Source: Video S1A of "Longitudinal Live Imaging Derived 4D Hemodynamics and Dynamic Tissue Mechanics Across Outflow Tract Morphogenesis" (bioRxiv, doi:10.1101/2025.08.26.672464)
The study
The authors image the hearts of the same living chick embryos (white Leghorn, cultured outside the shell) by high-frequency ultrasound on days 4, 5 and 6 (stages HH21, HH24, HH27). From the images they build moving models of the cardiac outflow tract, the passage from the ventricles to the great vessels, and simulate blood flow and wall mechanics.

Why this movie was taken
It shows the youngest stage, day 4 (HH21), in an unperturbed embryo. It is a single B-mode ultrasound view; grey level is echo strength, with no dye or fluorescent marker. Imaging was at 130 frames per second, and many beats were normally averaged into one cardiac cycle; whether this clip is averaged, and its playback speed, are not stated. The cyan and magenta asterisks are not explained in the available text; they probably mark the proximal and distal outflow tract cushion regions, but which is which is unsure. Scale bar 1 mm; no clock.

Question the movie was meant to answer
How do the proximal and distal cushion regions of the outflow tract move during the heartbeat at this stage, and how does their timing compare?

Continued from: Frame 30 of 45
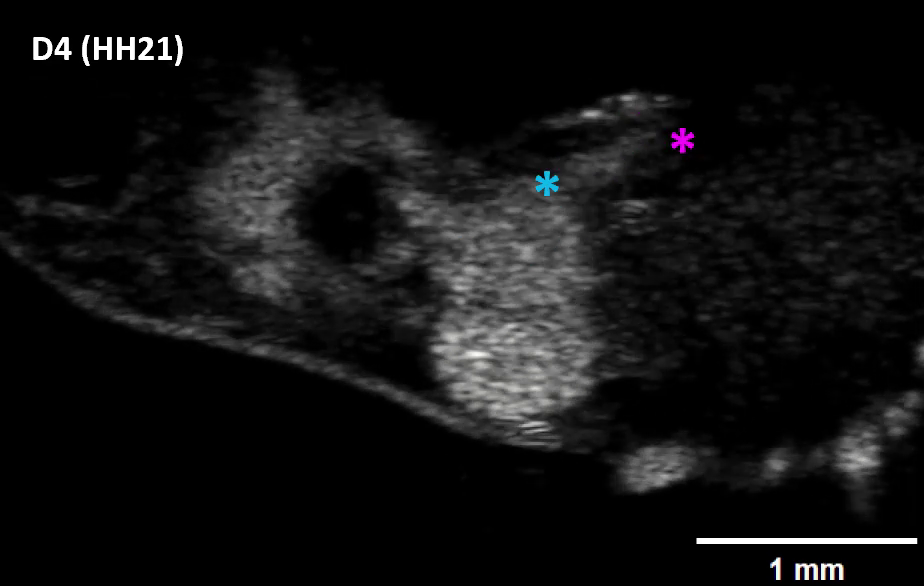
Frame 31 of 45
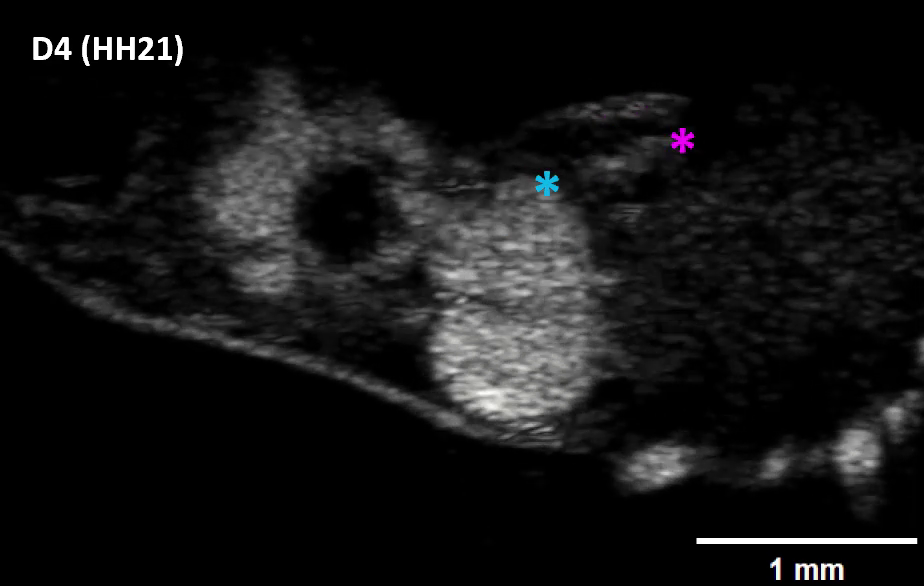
Closure now reaches the distal end of the outflow tract, probably as contraction of the sleeve spreads there and the cushions meet. The blood bridge still present at frame 30 has gone: a dark gap separates the limb's remaining strand from the large pool, which ends in a rounded, blunt tip at the distal asterisk. Toward the proximal end, a faint, patchy strand lingers under the arched wall echo, perhaps trapped blood or the pressed-together cushion surfaces. The dark layer above it looks thicker, as expected if cushion fills the emptied lumen.

The pool hardly widens, staying near 0.75 mm, so it is probably close to full and now cut off from the limb in this plane. A crease reappears at its waist, in a closed state like that of frame 19. It could be a wall fold between two compartments or a reflection; in a replayed clip, its return doesn't decide between them.

The tract is therefore shut from its ventricular end to its outlet, which should keep arterial blood from running back into the ventricle, though flow isn't measured.

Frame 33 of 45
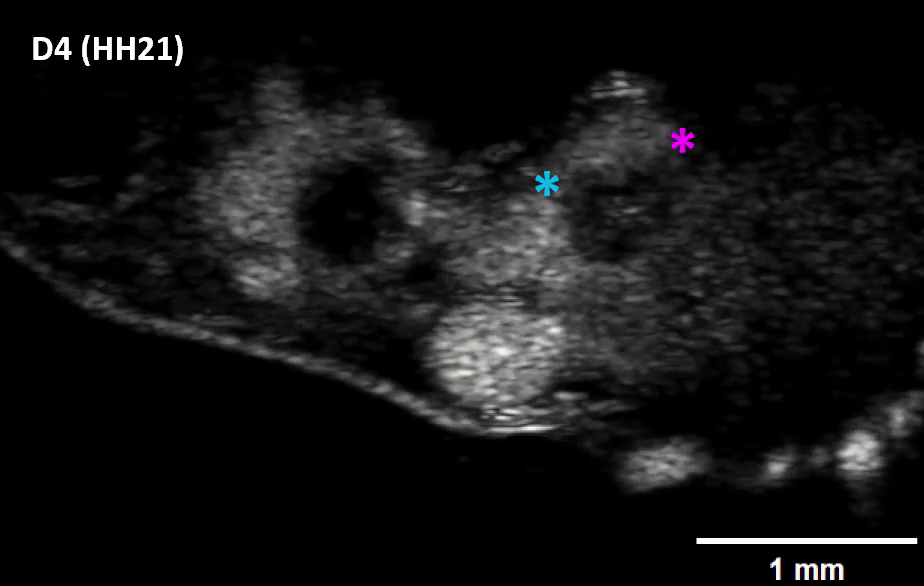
The outflow tract reopens as the rounded region shrinks, probably when the atrium empties into the neighbouring ventricle and blood forces the cushions apart. At frame 32 the lumen is still nearly shut, but the wall has eased outward by about 0.04 mm and the faint strand has broadened a little, by a similar small amount near both asterisks. This may be early relaxation of the sleeve, and it doesn't show which end opens first. By frame 33 speckle runs through both regions and the bend bulges outward by about 0.1 mm. The rounded region falls from about 0.75 to 0.6 mm and a dark constriction splits it from the column.

Diffuse speckle beside the pool already brightens slightly at frame 32, while the atrium still looks full, and spreads up toward the proximal end by frame 33. That order fits a relaxing ventricle that begins to fill before the atrium contracts; from other work at a later stage, an expanding ventricle does draw blood in directly (PMC6889516). The change is small, no ventricular wall is resolved, and motion through the plane could contribute.

This opening comes six steps after the last in a replayed clip, so it doesn't test the steadiness of the beat.

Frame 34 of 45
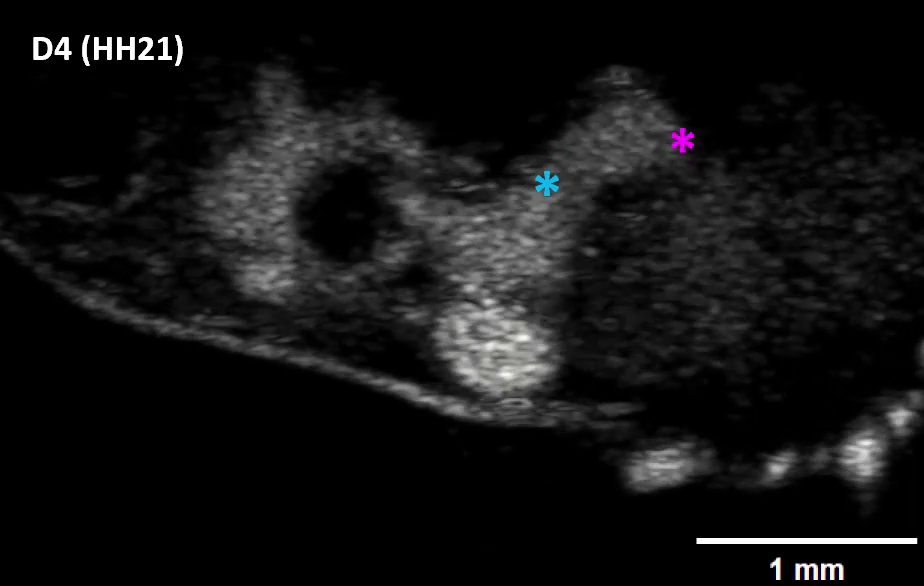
The outflow tract is now fully open, and the neighbouring ventricle is probably ejecting through it. Blood speckle forms a broad, continuous path from the proximal asterisk past the distal one into the column, and the limb's inner border sharpens, as if its cushions are pressed flat. Meanwhile the diffuse speckle beside the column withdraws, leaving a dark gap, as a contracting ventricle might.

The rounded region is smaller still, from about 0.6 to 0.55 mm, and lifts off the membrane, whereas at frame 28 it was already refilling. This frame therefore samples the replayed beat slightly earlier, so the beat is a little longer than six steps.

The column gains speckle along its flank nearest the arch vessels, although its total width hardly changes, while the rounded region is at its smallest in this opening. The two don't change in perfect step, which would fit an atrium lying beside the distal tract or aortic sac. However, speckle bridges them, and the step may straddle the moment when the atrium switches from emptying to filling, so one continuous space or motion through the plane remains possible.

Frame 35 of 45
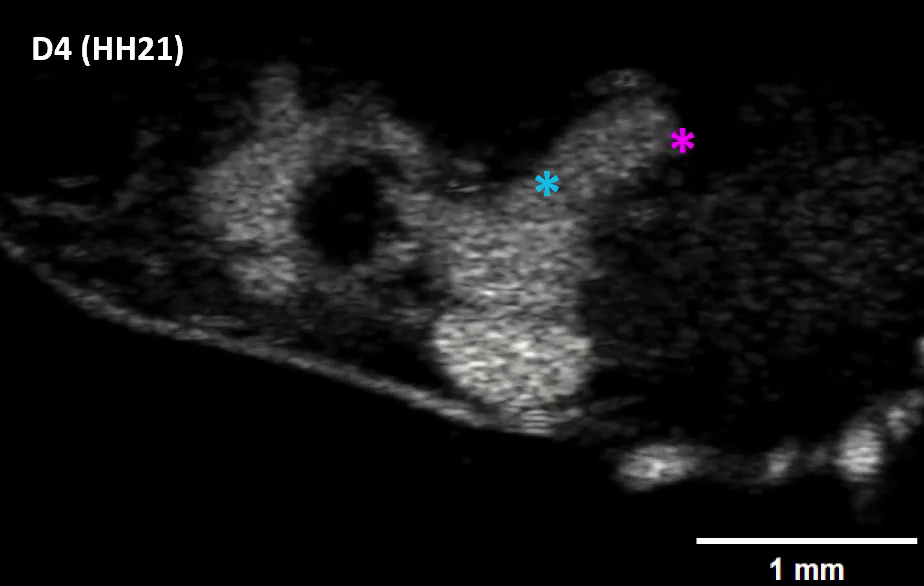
The rounded region, probably an atrium, has switched from emptying to refilling while the neighbouring ventricle is probably still ejecting through the outflow tract. It widens from about 0.55 to 0.7 mm and settles back onto the membrane. The diffuse speckle beside it fades further and the dark zone broadens, as expected if the ventricle is giving up blood, though the chamber's wall still isn't resolved.

The limb beside the proximal asterisk shows the first sign of closing. Its blood core slims at the bend, and a thin dark gap, probably cushion, reappears beneath the outer echo. The distal neck stays open and the column beyond it widens by about 0.1 mm, so limb blood may be moving that way, toward the arch vessels.

Closure is slightly less advanced than at frame 29, as expected if the same replayed beat is sampled a little earlier and lasts slightly over six steps. Because column and rounded region now widen together with speckle filling their waist, whether they are separate remains unproven.

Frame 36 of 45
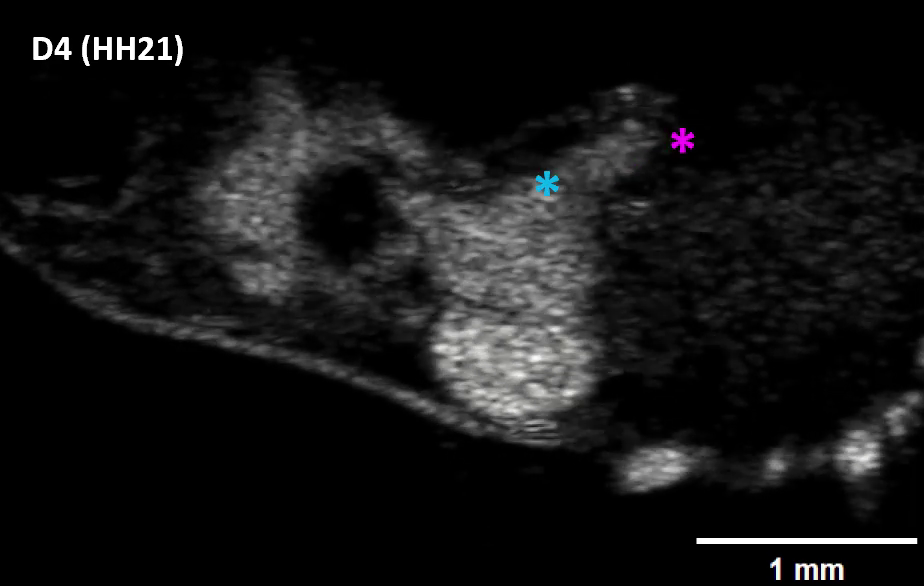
Closure of the outflow tract is now well under way, again led by the proximal side, probably as the sleeve shortens and the cushions move into the space blood is leaving. The limb's blood core beside the proximal asterisk thins from roughly 0.25 to 0.1 mm, fades, and draws back slightly, while the middle of the limb is still over 0.2 mm wide. The outer wall moves inward by about 0.07 mm, and a dark layer about 0.1 mm thick, probably cushion, opens beneath its arched echo and extends toward the distal end. The inner border retreats too, so cushion may be closing in from both sides, though tilt could contribute.

Blood still joins the limb to the column at the distal neck, which has narrowed only by about a quarter and whose outer edge is starting to dim. The column and rounded region keep widening, the latter to about 0.75 mm, so the probable atrium is nearly full.

The core is more substantial than at frame 30, six steps earlier, because this frame samples the replayed beat slightly earlier. Proximal narrowing with the distal neck still open should drive limb blood forward toward the arch vessels, although flow direction isn't measured.

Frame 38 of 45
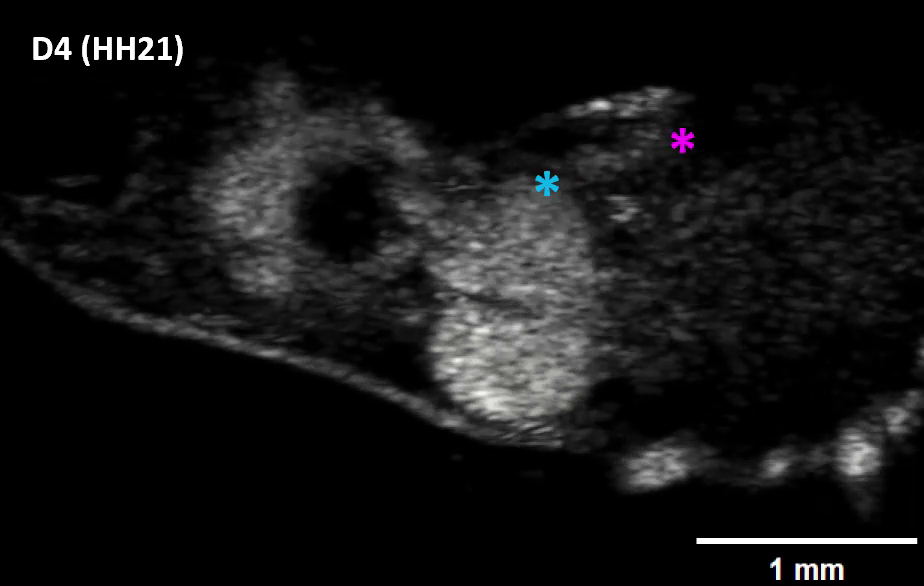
Closure of the outflow tract now completes at its distal end and the tract enters its closed phase, probably with the sleeve holding the cushions together. Most of the collapse takes one step: by frame 37 the proximal blood core is a faint strand and the link at the distal neck has almost gone. By frame 38 the column ends there in a rounded tip. The strand stays patchy, so some blood may remain trapped. The distal side thus follows the proximal within about one step.

The outer wall moves a further 0.06 mm inward by frame 37, forming a continuous arch over a dark, probably cushion-filled layer, then eases outward by about 0.03 mm at frame 38 while the lumen stays nearly shut. The sleeve may be starting to relax before the cushions part.

The rounded region stays near 0.75 mm, so the probable atrium is full. The crease at its waist is visible, from a fold between compartments or a reflection. Diffuse speckle beside the column brightens slightly at frame 38 while the rounded region is still full. This could be early ventricular filling, but the change is small and motion through the plane could produce it.

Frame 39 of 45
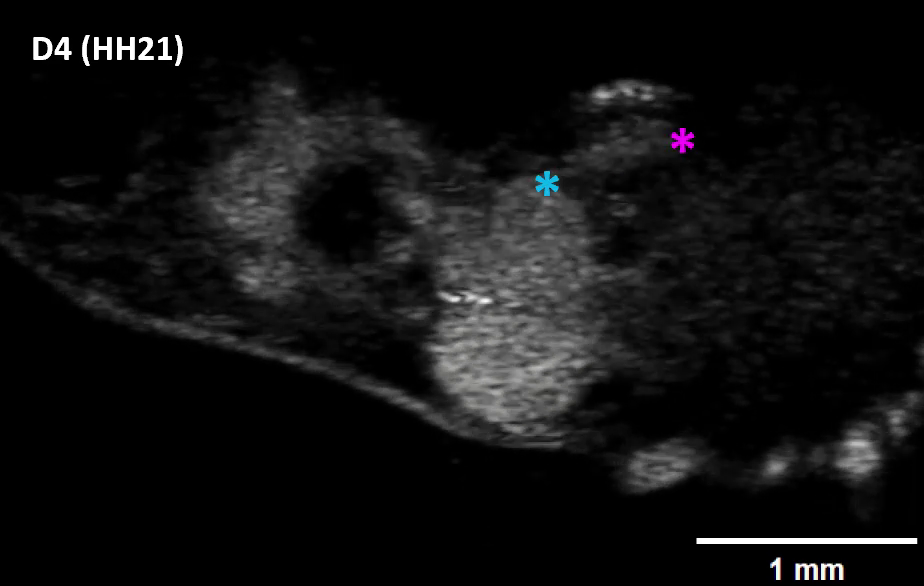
The outflow tract is probably at the very start of reopening. Along the limb, the patchy strand spreads into a broader, faint speckled core, most clearly in its middle, and the dark, probably cushion-filled layer above it shrinks. The outer wall moves outward by about 0.06 mm, and its long arched echo contracts to a short cap over the bend. At the distal asterisk the column still ends in a blunt tip, barely linked to the limb. The whole image is about a fifth dimmer here; allowing for that, the proximal and distal ends brighten by similar small amounts, so neither clearly opens first.

This is the same part of the replayed beat as frame 20, where the lumen was also almost shut. A relaxing sleeve could let blood or cushion spread in the limb before ejection, though wall motion through the plane could do the same.

The probable atrium stays full at about 0.75 mm. The crease at its waist now gives a short, bright echo reaching only partway across, as a smooth wall fold facing the beam might. Some speckle lies along its lower flank, but a dark pocket beside the column persists, so ventricular filling isn't clear.

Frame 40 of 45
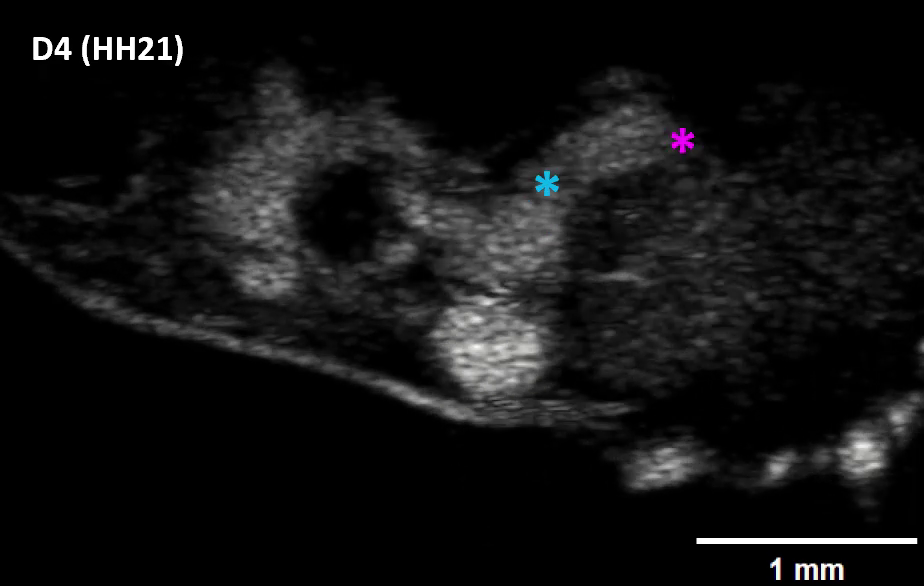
The outflow tract reopens fully, probably as the atrium empties into the ventricle and blood is driven on through the tract. Blood speckle now runs from the proximal asterisk past the distal one into the column. The bright outer cap fades and the dark layer beneath it fills, as if the cushions were pressed aside. Both marked regions open within this one step, so the faint broadening along the limb at frame 39 came before full opening but gives no order between them.

The rounded region shrinks from about 0.75 to 0.5 mm, lifts off the membrane and is pinched from the column, while diffuse speckle spreads widely beside them. This is the opposite behaviour expected of a contracting atrium and a filling ventricle. The column narrows too, so it may also be losing blood, perhaps as part of the same atrium, and no ventricular wall or inlet is resolved. Atrial emptying and opening of the tract fall in the same step, so any delay between them is hidden.

Openings at frames 21, 27, 33 and 40 give a beat of slightly over six steps, but blood speckle partly shared between this frame and frame 21 shows that one stored beat is being replayed.

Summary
The day-4 outflow tract works as a pulsing tube without valve leaflets: blood opens the lumen, then the contracting muscle sleeve probably presses soft cushions together. One image is held through frame 13, and another from frame 40 to the end, so movement is shown only between them. The tract is open at first, closes at frames 16 to 19, and then cycles, fully open by frames 21, 27, 33 and 40. A beat takes about 6.3 frame steps; real time is unknown without a clock. Frame 28 repeats frame 14 down to the blood speckle, and other matching phases share speckle too, so the clip replays one stored beat, perhaps an average, and its repeats are not independent. The limb's blood core falls from about 0.3 mm to a faint strand and stays small until reopening. The outer wall moves inward by about 0.14 mm, and echo-poor cushion probably fills the remaining space. The rounded region, probably an atrium, shrinks around each opening while diffuse speckle, probably a filling ventricle, spreads beside it; it refills while the tract is open. Flow direction and chamber identity were not measured.

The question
The movie answers this for one recorded beat. Companion movies use magenta for the proximal and cyan for the distal outflow tract. Both regions open and close once per beat. Because each replay is sampled at slightly different moments, the frames can be put in order within the beat, about one-twentieth of a cycle apart. Closure then runs proximal to distal: it is half complete at about 0.3 of a cycle near the proximal mark and about 0.4 near the distal mark, counting from frame 21, with the middle of the limb in between. The lag is roughly a tenth of a cycle, some 40 to 50 ms if the heart beats 2 to 2.5 times per second. Opening is nearly simultaneous, within about one-twentieth of a cycle along the limb. This agrees with the proximal-to-distal closure seen at HH18 (PMC3402486). Out-of-plane motion and unresolved cushion edges still prevent exact cushion displacements.

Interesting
1. The lumen nearly disappears while its outer wall moves in by only about half the open lumen width, and the wall eases outward again before the lumen reopens (frames 18 to 20, 24 to 26, 37 to 38). Cushion may therefore both complete the seal and hold it as the muscle begins to relax. I'm moderately confident, since only one wall is resolved and tilt could contribute. Four-dimensional OCT could measure wall and cushion together, before and after hyaluronidase thins the matrix.

2. A patchy strand persists in the closed limb (frames 26, 31, 38). It may be trapped blood, an incomplete seal or touching cushion surfaces; confidence in which is low. Doppler or tracked fluorescent red cells, with cross-sectional imaging, would show whether backflow leaks through.

3. The diffuse speckle beside the rounded region brightens slightly while that region is still full (frames 32, 38), then strongly as it shrinks and the tract opens (frames 21, 27, 33, 40). This could mean that the ventricle starts to fill by its own relaxation and the atrium then tops it up just before, or even during, opening of the tract. Confidence is low to moderate. Full-rate imaging with ECG and Doppler at the atrioventricular canal and outflow tract would identify the chambers and measure the delay.

